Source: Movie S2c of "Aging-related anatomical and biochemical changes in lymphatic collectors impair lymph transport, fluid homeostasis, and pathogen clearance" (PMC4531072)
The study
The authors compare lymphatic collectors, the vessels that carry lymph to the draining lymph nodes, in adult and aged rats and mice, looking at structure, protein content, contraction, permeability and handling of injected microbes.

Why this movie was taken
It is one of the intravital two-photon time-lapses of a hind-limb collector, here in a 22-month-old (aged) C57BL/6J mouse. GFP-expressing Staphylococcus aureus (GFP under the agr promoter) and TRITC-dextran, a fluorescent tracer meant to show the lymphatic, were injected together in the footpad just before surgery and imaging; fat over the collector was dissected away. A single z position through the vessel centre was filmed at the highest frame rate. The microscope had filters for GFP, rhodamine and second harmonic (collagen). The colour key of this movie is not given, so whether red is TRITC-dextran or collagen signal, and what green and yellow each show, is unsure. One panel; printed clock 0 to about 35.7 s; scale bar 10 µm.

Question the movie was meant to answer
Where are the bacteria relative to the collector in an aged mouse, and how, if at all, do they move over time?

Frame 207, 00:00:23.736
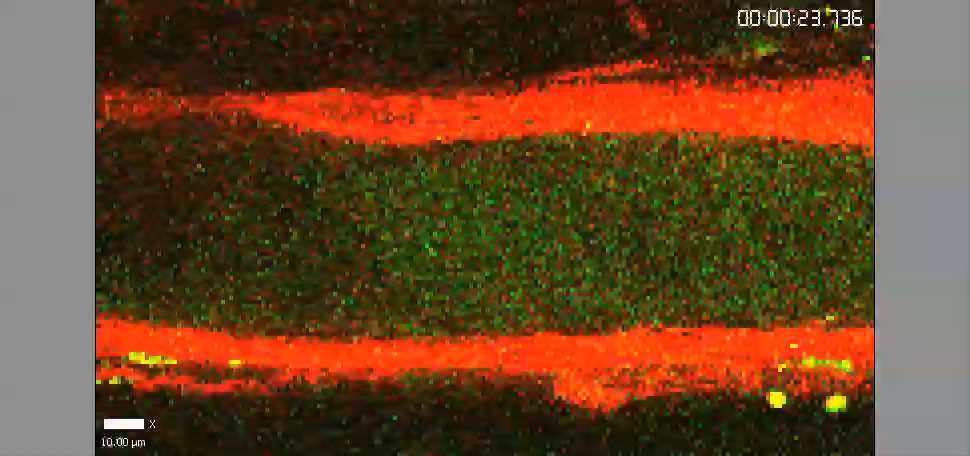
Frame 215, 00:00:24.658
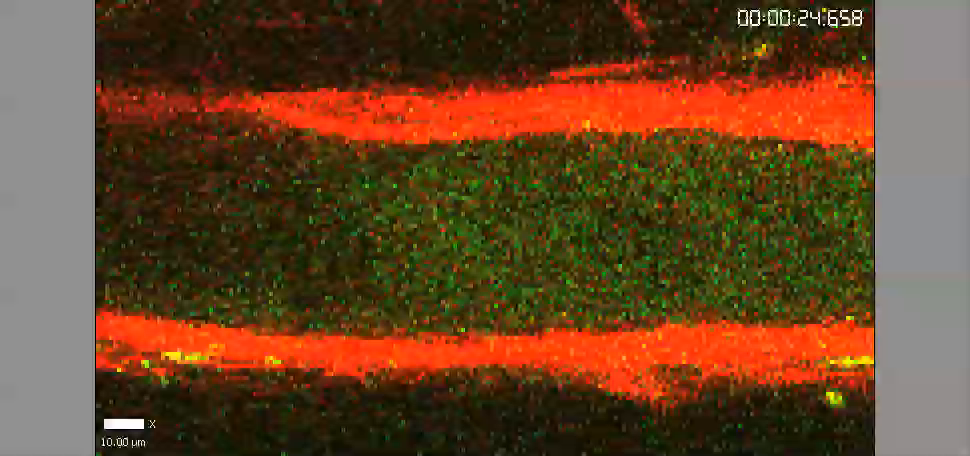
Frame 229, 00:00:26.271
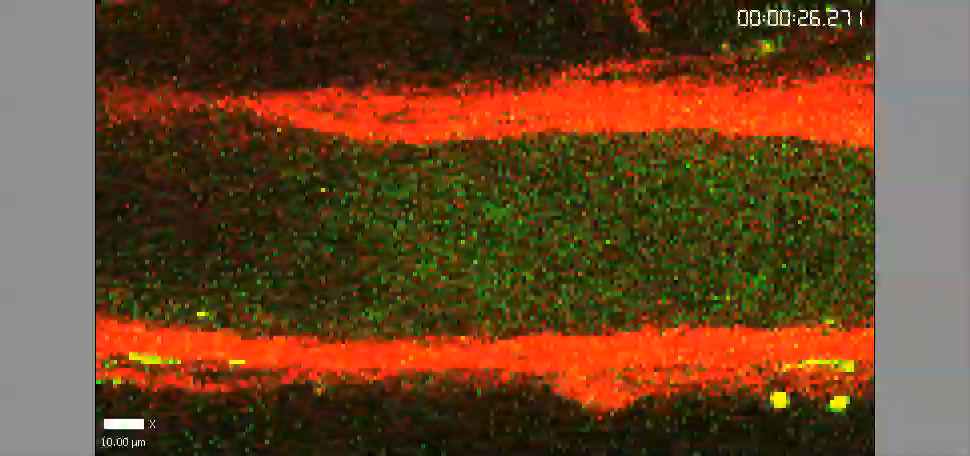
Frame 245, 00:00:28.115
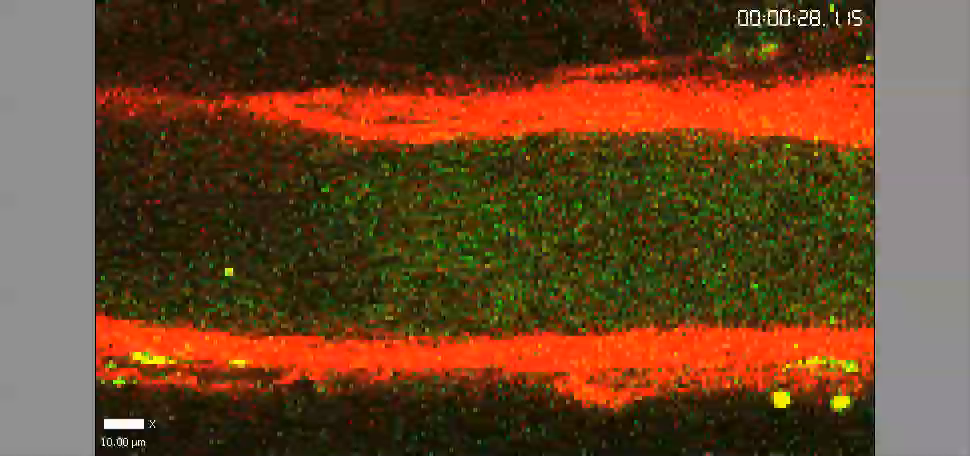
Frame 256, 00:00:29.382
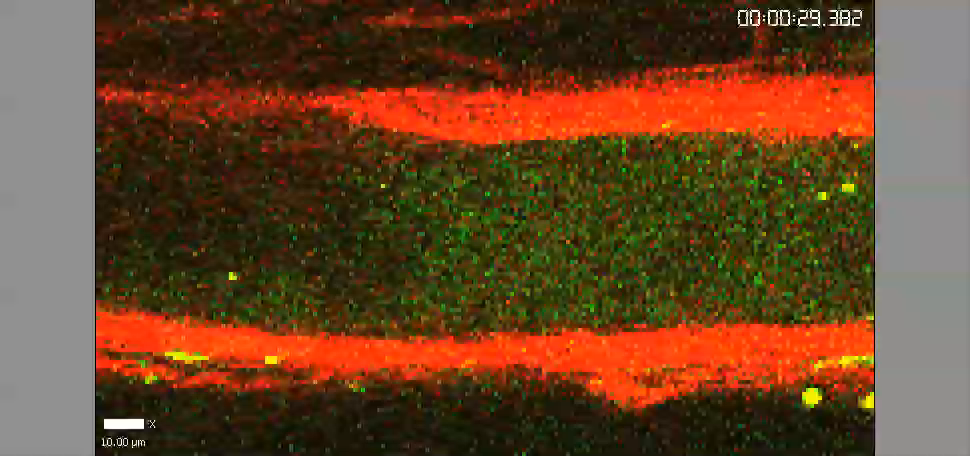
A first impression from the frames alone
A non-motile particle leaves the endothelial face and moves across the lumen with almost no downstream travel. Seen: a speck appears at the inner face at about 25.93 s and lies about 7 µm into the lumen by 26.50 s, with no measurable downstream progress. Lymph at that depth elsewhere carries particles at 70-100 µm/s. Known: S. aureus has no flagella, and diffusion of a roughly 1 µm particle in water over 0.6 s covers about 1 µm or less. Inference: a displacement of roughly 10 µm/s across the stream needs another cause. Options are a local recirculating or stagnant pocket, inflow from a side branch or through the wall, a particle on a flexible tether swinging out, or a path along the roof or floor of the vessel where the optical plane is off centre. It is the only such path found in the movie, and inflow or a tether would be new for this system.

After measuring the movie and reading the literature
Particle crosses a lymph stream near the wall
In an old mouse's lymph vessel, one bacterium-like speck (1 of 15 tracked in this film) appeared beside the wall and moved about 6.5 µm into the stream in 0.6 seconds while drifting slightly backwards; passive carriage by a local eddy or by obliquely entering lymph is the likeliest cause, but neither was tested.

What caused this path is untested: the film has one optical plane, few particles and no confirmed valve. What is seen is this. In an aged mouse's lymph collector, 1 of 15 tracked lumen particles moved across the stream; the other 14 ran within 8 degrees of the axis. The speck came into view beside the inner face of the lower wall at 25.93 s and in 0.58 s moved 6.45 µm into the lumen, slipping about 1.8 µm upstream relative to the wall. The wall and image were still over those six frames, so this is not drift, and the spot is far above noise.

Two parts of the first reading go too far. The speck is not seen resting on the endothelium: the site is empty in frames 219-224 and only faint in 225. And frame 233 falls in a breathing jump of at least 30 µm, so it cannot safely be joined to the path.

The speck sped up from about 6.5 to 17 µm/s as it left the wall, as fluid turning away from a surface would make it do. Most mid-lumen tracks first appear along a slanting dim edge and tilt slightly toward the opposite wall; breathing brings slanting tissue across the lumen into view upstream, perhaps a valve leaflet, perhaps a glancing cut through the roof. A weak second candidate, joined by eye in frames 256-260, rises at the same place and turns downstream. I infer passive carriage, by a small eddy or by lymph crossing the plane obliquely, about equally likely.

Some measurements count against a lasting eddy. About 15 µm downstream, wall-side particles already move forward at 41 µm/s, and in S2b, which seems to be the same vessel, most such tracks run at 125-149 µm/s slightly further on. The neighbouring tilt is only 3-8 degrees, and one track nominally tilts the other way. A tether or wall inflow has no positive evidence but is not excluded.

Repetition is not testable: in S2b the site falls just outside the field. Elsewhere no repeat was accepted in S2b or seen in adult S2a, which was not formally linked.

The source paper reports only transit of bacteria; the passages, Fig. 5 and Fig. S1 that I saw plot no paths. Valve eddies have been filmed with 1 µm beads in isolated rat lymphatics, with credit to Florey in 1927, and simulated. What remains new is one in vivo path, consistent with that known kind of flow. A fast volume film or dense beads at this site would decide.

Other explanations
1. Oblique path through the optical plane, or along roof or floor: about 0.38, inside the family above. For: late appearance, dim and broad in 226, fading in 232, tracks starting along a slanted edge. Against: visible for about 0.6 s with mainly in-plane motion. Test needed: z stack; cannot be run. 
2. Tethered particle swinging out, or detachment after adhesion: about 0.08. For: hardly any axial travel. Against: not at the wall in 219-224, no tether visible, speeds up away from the wall and drifts upstream (a tether in forward flow should swing downstream, inference). Not excluded. 
3. Inflow from a side branch or through the wall: about 0.05. For: spots outside the nearby wall. Against: no gap or branch seen; track starts at the inner face. Not excluded. 
4. Different particles or noise joined: about 0.05. Against: six consecutive frames, smooth path, few false detections. 
5. Breathing, drift or wall motion: about 0.02 for 226-231; likely dominant in 233. 
6. Crawling carrier cell or motility: about 0.01; 11-17 µm/s is far too fast for a crawling cell, and S. aureus has no flagella (established knowledge). Diffusion of a 1 µm sphere gives about 0.9 µm rms in 0.58 s (estimate).

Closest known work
Nearest: PMC8357335 (opened by passages): micro-PIV with 1 µm beads in isolated rat lymphatics; films and maps eddies around thoracic duct and mesenteric valve leaflets, credits Florey 1927 with the first report, and notes out-of-plane particle motion there. Same: micrometre particles in local recirculation. Differs: isolated vessels, confirmed valve, dense seeding; not in vivo, no bacteria, no ageing. What is left as new is only one in vivo particle path in an aged mouse, with no confirmed valve or eddy. 
PMC11141778 (opened by passages): 2D simulation of cell transit with recirculation near lymphatic valves; a model. 
PMC6650476 (opened by search only; no match for recirculation terms). PMC3707814 (not available). A search for intravital bacteria in collectors gave no matching title.

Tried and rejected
Drift and wall motion (rejected for 226-231). Noise. Frame duplication: none (smallest mean difference 12.2). The first detector gave no output and was replaced; its null was not used. S2b tracks 178-184 (joins unlike points across a breath) and 134-136 (44 degrees, at the opposite wall) were viewed and not accepted as repeats; track 85 was not inspected by eye, so it is not claimed either way. S2b links from frame 54 may merge unlike points. Continuation into frame 233 is not accepted. Not run: formal linking in S2a, tracking in S3, separate raw channels, z structure.

